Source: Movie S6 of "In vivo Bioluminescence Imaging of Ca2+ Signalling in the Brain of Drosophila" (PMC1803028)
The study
The authors express the calcium-sensitive bioluminescent reporter GFP-aequorin in chosen neurons of living Drosophila, expose the brain, and count emitted photons over long recordings while drugs are applied in the bath.

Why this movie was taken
It belongs to the drug tests on the calcium signal evoked by nicotine in the mushroom bodies. The reporter is driven in the mushroom body neurons (Kenyon cells; OK107 driver, per the text). Thapsigargin, which depletes calcium stores in the endoplasmic reticulum (2 µM in the methods), is given 15 min before and during nicotine (100 µM). There is no excitation light: coloured pixels are detected photons, in pseudocolour from 0 to 5 photons per pixel; more light means higher calcium. Single panel, 20× objective. Each frame sums 60 s of light and is shifted by 10 s from the last, so neighbouring frames overlap; 75 frames cover roughly 12 min. No clock, scale bar or mark of drug application is visible in the frames supplied.

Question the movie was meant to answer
With thapsigargin present, when and where does calcium-dependent light change in the mushroom bodies around nicotine application?

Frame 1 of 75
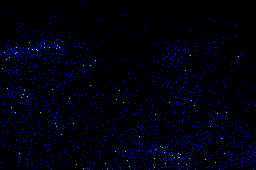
Kenyon cells, the intrinsic neurons of the mushroom bodies, are at or near resting calcium here. Their dendrites in the calyx receive cholinergic input from olfactory projection neurons, and their axons run through the peduncle into the lobes. Nicotine mimics that input: it opens nicotinic receptors, cations enter and depolarise the cell, and calcium follows through the receptors and voltage-gated channels. In many neurons this entry also triggers release from the endoplasmic reticulum through ryanodine or IP3 receptors. Thapsigargin blocks SERCA, the pump that refills this store, so the experiment asks how much of the nicotine response, and of its spread and duration, depends on stored calcium.

GFP-aequorin reports this by emitting a photon when calcium triggers its bound coelenterazine, which spends that molecule, so light reflects both calcium and the remaining reporter.

Over this first window, emission is sparse: mostly single photons, few pixels with two or more, and no compact bright calyx or lobe. Photons are denser in broad patches on both sides of a dimmer middle, possibly the two hemispheres, and along the lower edge, but I cannot assign compartments. The field beyond the upper margin is almost empty, so detector noise is small and most of this scatter is probably resting reporter light. If thapsigargin is already present, as the protocol implies, it is not causing a strong calcium rise now.

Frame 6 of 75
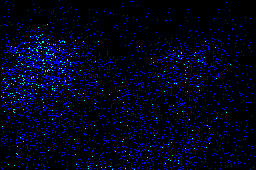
Kenyon cells have begun a strong, abrupt calcium rise, probably because nicotine has reached the brain and opened their nicotinic receptors. GFP-aequorin emission is flat through frame 4, stirs in frame 5, mostly in one hemisphere, and climbs steeply in frame 6. A photon stays in view for twelve frames, so neighbouring frames share most of their light. The newest step alone carries roughly two to three times the resting emission at frame 5 and about thirteen times at frame 6, far more than the summed image suggests.

The rise is strongest in a broad region on one side, where many pixels now collect two or more photons, and weaker in a matching patch across the dim middle. This supports two hemispheres responding nearly together, though calyx, cell bodies and lobes remain unresolved. The asymmetry could reflect reporter content, depth or drug access rather than excitability.

If thapsigargin has depleted the stores as intended, influx through receptors and voltage-gated channels probably suffices to start the response. Thapsigargin alone seems a less likely trigger after 15 min of exposure.

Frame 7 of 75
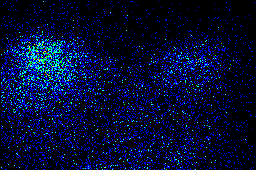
Kenyon cells are still driving calcium upward, and the response is now concentrating within each hemisphere. In the stronger one, the summed light has more than doubled in a compact core, where some pixels now reach four or five photons. Only one step of light is new, yet it outshines the whole preceding window: the emission rate itself is climbing, beyond simple accumulation. The opposite side brightens in a smaller, matching focus.

The paired foci probably mark the calyces and surrounding cell bodies, where the dendrites receive cholinergic input and nicotinic receptors should be abundant. No anatomical outline is shown here, but a companion nicotine movie of the same study, with a GFP outline, places the calyx and cell bodies as a bright cap with the peduncle and lobes below, which fits this layout. Light also rises beyond the foci, from spreading axonal activity, scattered light or both. Because aequorin emission rises steeply with calcium, the core may exaggerate the underlying difference.

If SERCA is blocked, continued influx with less clearance into the ER could support this rise; without matched recordings, I cannot separate those contributions.

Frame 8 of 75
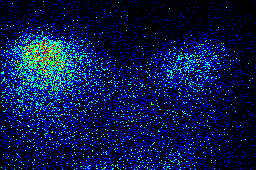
Kenyon cells are still holding calcium high, with no sign yet that the response is failing. In the stronger hemisphere, the presumed calyx and cell-body region fills with pixels at four or five photons, and its margins brighten too. The newest 10 s must far outshine the resting interval that left the window, so emission is sustained and perhaps still climbing. Where pixels reach the top of the scale, the true peak may be hidden.

Acetylcholinesterase cannot break down nicotine, so receptors probably keep reopening while the drug penetrates deeper and recruits more cells; receptor desensitisation and reporter consumption are not yet dominant.

The opposite focus grows more modestly. Weaker light also strengthens between and below the foci, including a patch at the lower edge that could be lobe axons or other OK107 neurons. The upper midline stays dark, so scattered light alone is an incomplete explanation. If stores are empty, influx is maintaining this rise.

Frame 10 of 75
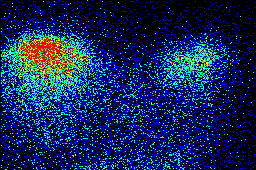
Kenyon cells in both hemispheres are still at high calcium about 50 s after the first light, taking the stated 10 s step, but the signal has just turned over. The summed image keeps filling in because the window is still swapping resting intervals for active ones. The light added per step was greatest around frames 8 and 9 and is now about a quarter lower, wherever the display does not saturate. In the stronger hemisphere, most pixels in the upper core of the presumed calyx and cell-body region reach the top of the scale, so its own peak is hidden.

The opposite focus is clearer to judge. Its emission crests at frame 9 and eases slightly; the outer half leads the fall while the midline side is still rising. Different Kenyon cells, or first dendrites and then cell bodies, probably respond in succession.

The lower-edge patch, possibly lobe axons, peaks at frame 8 and has already lost nearly half its emission. Receptor desensitisation, loss of axonal drive, reporter consumption or calcium extrusion could each contribute. With SERCA blocked, plasma-membrane pumps and sodium-calcium exchange probably carry most extrusion, and they now begin to gain on influx.

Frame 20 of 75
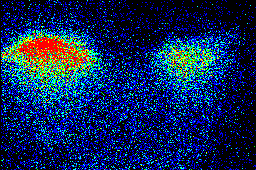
Kenyon cell calcium signalling collapses during this interval: the light emitted per step falls to about an eighth of its frame 10 value by frame 20. The summed image hides this at first. It grows to a maximum at frame 17 because resting intervals are still being replaced, and its fall from frame 18 is the first bright intervals leaving a twelve-step window, 120 s at the stated step. The abrupt-looking drop therefore does not time a late calcium fall; the real fall is fast until about frame 16 and then flattens.

The decline is ordered in space. In the stronger focus, the lower margin peaks at frame 8, the upper border at frame 9 and the midline-facing arm at frames 10 and 11. In the weaker focus, the outer half peaks at frame 9 and the midline side between frames 10 and 12, then fades more slowly. Lobe-side light falls fastest of all. In drug-free flies given nicotine, the calyx peaks about 6 s before the cell bodies (PMC4596083). A similar sequence may contribute here, but the slower shift also fits gradual drug penetration.

Receptor desensitisation, channel inactivation and aequorin consumption could all reduce emission. If SERCA is blocked, any true calcium fall probably relies on plasma-membrane extrusion and mitochondrial uptake.

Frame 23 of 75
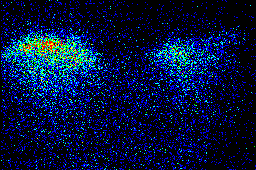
Kenyon cells have moved onto a slow tail of the nicotine response in both hemispheres. The summed light halves at the foci from frame 20, with the steepest step between frames 20 and 21, but this is mainly the brightest early intervals leaving the window. The light actually added per step changes little, down by about a fifth, and stays near three times its starting level overall and about six times at the foci. Calcium entry has therefore not fully stopped, or clearance is slow.

The lower-edge patch behaves differently. Its summed light still includes the end of the first response, but what it adds now is only slightly above rest. If lobe axons lie there, their calcium entry has largely ended while the calyx and cell-body regions keep emitting. The weak field between hemispheres keeps about three times its resting light, partly scattered from the foci.

In the stronger hemisphere, the midline-facing arm fades too, leaving the upper band strongest, while the opposite focus keeps its midline side. Receptor desensitisation with plasma-membrane extrusion could explain the decline without ER uptake, but reporter consumption remains an alternative.

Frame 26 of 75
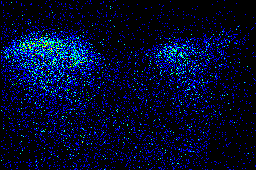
Kenyon cell calcium signalling holds on its slow tail in both hemispheres. The summed light keeps dropping because the last strong intervals of the first response are leaving the window; only a quarter of this window is new since frame 23. The light added per step barely falls, so the cells themselves change little here.

The stronger hemisphere's upper band loses nearly all its full-scale pixels, and its midline-facing arm dims in about the same proportion. The opposite focus dims too, keeping a small midline-side core.

Both presumed calyx and cell-body regions still emit several times their starting light. Residual nicotinic entry, or slow clearance with SERCA blocked, could sustain this tail. Store-operated entry, known to follow ER depletion in other cells, is another possibility, but the movie cannot distinguish them. In the lower-edge patch, the decline has halted just above rest; any change there is still within photon noise.

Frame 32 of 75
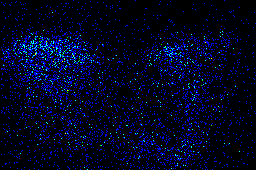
Lobe axons in the weaker hemisphere have probably started a faint second calcium rise while the Kenyon cell bodies and dendrites stay on their tail. The lower-edge patch had stopped emitting much above rest around frames 19 to 23; from about frame 28 it adds roughly twice its resting light per step, and its summed light grows between frames 28 and 32. A faint strip linking it toward the focus also holds steady. The two foci lose about a quarter to a third of their summed light over the same frames, so scatter from them cannot explain the gain, and the reporter in the axons was clearly not exhausted.

The timing is telling. In the drug-free nicotine movie of the same study, the lobes light up strongly in a delayed response minutes after the first one. Here the gain comes about four minutes after the first light at the stated step and is far smaller. Depleted stores could limit it, but that is a guess from different flies.

In the stronger calyx and cell-body region, full-scale pixels have vanished, leaving mostly one or two photons per pixel. Reduced nicotinic entry with slow extrusion would fit this tail, but so would dwindling reporter.

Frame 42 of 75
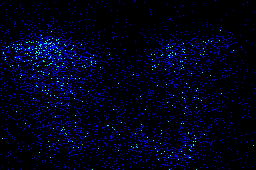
Lobe axons below the weaker focus pass through the crest of their faint second calcium rise and return to rest. The patch reaches its greatest summed light around frames 34 and 35, about twice its starting level, as a curved band with a column running up toward the focus. Light added per step is back at rest by about frame 36, so the dimming that shows near frame 42 lags the real end. A sparser column and patch below the stronger focus hold level to about frame 41, without a clear gain. This paired layout fits peduncle and lobes, as in the GFP outline of a companion movie.

The bout is weak and brief. In the drug-free nicotine movie, the delayed lobe response grows larger than the lobes' first response; here it stays a quarter of it or less. Store depletion by thapsigargin could explain the difference, though fly-to-fly variation or reporter loss could contribute.

The presumed calyx and cell-body regions show no second surge. Their emission holds a low plateau, about three to four times the starting level, until around frame 42; the stronger one retreats to a small upper core. Residual nicotinic entry, slow clearance with SERCA blocked, or store-operated entry could hold that plateau.

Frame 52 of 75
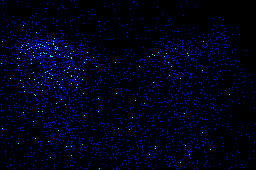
Kenyon cells drift closer to rest, with no new calcium rise, and the two hemispheres are at different stages of that return. The weaker calyx and cell-body region has lost most of its multi-photon pixels and is now a diffuse field of single photons, though this window still holds about twice the light seen there before the response. The light it adds per step has only now come down to its starting level. The stronger one keeps its upper core until about frame 47, then thins to a faint upper band. Light just below this band holds better, so the stronger region becomes more even. Greater reporter content could explain the longer visible tail without any difference in calcium handling.

The presumed lobe patch below the weaker focus loses its curved outline by about frame 47, as the last of its second, weak bout leaves the window. What remains there is slightly below its starting light.

If SERCA is blocked, plasma-membrane extrusion probably suffices to bring calcium down slowly. Sustained store-operated entry, if present, must be small, though reporter loss could mask some of it.

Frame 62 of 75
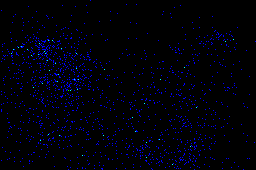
Kenyon cells in both hemispheres continue toward rest with no new calcium rise, and the light that remains no longer follows the pattern of the peak. The stronger calyx and cell-body region loses most of its multi-photon pixels by about frame 57 and thins slowly afterwards. Its upper band fades more than the midline-facing part below, leaving two loose, similarly faint clusters, and only this region is still a little above its starting light.

The weaker focus nearly empties at its centre and drops below its starting light, while a small patch at its upper outer edge and the lower-edge patch hold their sparse light. These sites responded less, so they may simply retain more unspent aequorin, which would make them stand out even at resting calcium; a small residual calcium entry is the alternative.

An emission rate below the start points to spent reporter at the foci, although lower resting calcium would look the same. If SERCA is still blocked, the continued decline argues against a large sustained store-operated entry, but reporter loss weakens that inference.

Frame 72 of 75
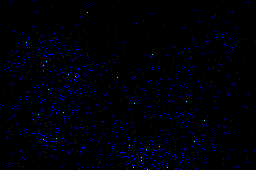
Kenyon cells are now quiet in both hemispheres, about 11 min after the rise began at the stated step, and no further response has appeared. The stronger calyx and cell-body region loses its upper band first, by about frame 69. Its midline-facing cluster lasts slightly longer, then thins to loose single photons by frame 72. Whole-field light is about half of that before nicotine acted, so this is not simply a return to the starting state: part of the reporter has probably been spent. The small outer patch of the weaker focus also loosens.

The presumed lobe patch below the weaker focus loses less than the foci and is now the densest site, with a fainter counterpart below the stronger focus. This reverses the ranking at the peak. Slow emission from unspent aequorin at resting calcium probably explains it best, although weak axonal calcium entry remains possible. The patch's slight shift toward the midline is close to photon noise.

If SERCA remains blocked, the cells probably cleared calcium without ER refilling, but reporter loss at the foci prevents proof of full recovery.

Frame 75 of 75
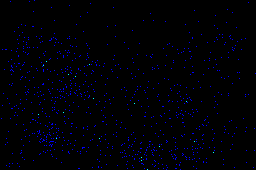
Kenyon cells end the recording quiet in both hemispheres, with no further rise in the nearly 12 min since the response began at the stated step. Only a quarter of this window is new since frame 72, and emission thins by about a tenth, to less than half of its starting level. The stronger calyx and cell-body region loses a few more photons from its upper and midline-facing parts. The presumed lobe patch below the weaker focus also loosens, while its counterpart below the stronger focus looks more compact, at about its starting light. These small, opposite changes are near photon noise, and the overlapping windows would make even a chance cluster persist, so I would not read them as renewed axonal calcium entry.

Under thapsigargin, then, the movie shows one abrupt, two-sided response whose emission peaked around frames 8 and 9, a decay over minutes, and a faint, brief second rise in the presumed lobes near frames 28 to 35. If the stores were depleted, influx probably sufficed to generate the first response, and plasma-membrane extrusion to end it, though reporter consumption may exaggerate the recovery. The drug-free movie has a strong delayed lobe response, so stored calcium may normally support that later phase.

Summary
Kenyon cells receive cholinergic input, which nicotine mimics by opening nicotinic receptors. Cations enter, the cells depolarise, and calcium rises through the receptors and voltage-gated channels. GFP-aequorin turns that rise into photons but is consumed as it does so. Thapsigargin should have depleted the ER store by blocking SERCA, leaving influx as the main source.

Emission is flat through frame 4, stirs in frame 5 and climbs steeply from frame 6 in both hemispheres, more strongly in one. Light concentrates in two foci, probably calyces with surrounding cell bodies, and weaker light appears below, perhaps from lobe axons. Light added per step peaks at frames 8 and 9, 30 to 40 s after onset at the stated 10 s step, falls steeply to about frame 16, then tails off for minutes, returning to its starting level near frame 50. Below the weaker focus, the presumed lobes show a faint second rise around frames 28 to 35. Receptor desensitisation and plasma-membrane extrusion could end the response without ER uptake, but reporter consumption also lowers the light.

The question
The movie answers this partly. For timing, onset is frame 5 and peak emission frames 8 and 9. The summed images peak only at frame 17 and collapse from frame 18 because each photon stays in view for twelve frames. That means either 120 s windows at 10 s steps or 60 s windows at 5 s steps; in the second case all times here halve. For place, two foci dominate, while the lower areas peak with them and fade sooner. The layout matches the GFP outline in a companion movie, but compartments are not outlined here. The clearest contrast is the delayed phase. In the drug-free nicotine movie of the same study, the lobes' delayed response exceeds their first one; here it reaches about a quarter of the first in summed light, or about a seventh above rest, in one hemisphere. This suggests that stores support the delayed lobe response more than the first one, but it compares single flies. Drug application is unmarked, thapsigargin's earlier effect was not recorded, and store depletion was not tested.

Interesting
First, the active zone within the foci shifts. Emission peaks at the lower margin of the stronger focus, then at its upper border, then in its midline-facing arm, over frames 8 to 11; in the weaker focus it moves from the outer half to the midline side. Calyx before cell bodies is known from drug-free flies (PMC4596083); drug access or reporter loss could also contribute. I am fairly sure of the shift and unsure of the cause; subtype-specific drivers with a fluorescent calcium indicator could test it.

Second, the faint second rise is real above photon noise: the lobe patch doubles its emission while the foci lose light. I am fairly sure of the rise and only moderately sure that it is a remnant of the delayed lobe response. Recordings from many flies with and without thapsigargin, or with IP3 or ryanodine receptors knocked down in Kenyon cells, could test it.

Third, frame 75 holds less than half the light of frame 1. Reporter consumption is likely, though lower resting calcium is possible. The lobe patch, already visible in frame 1, outlasts the foci at the end, probably through unspent reporter. Releasing all remaining aequorin by lysis in high calcium would calibrate this, and mapping GFP would establish the anatomy.

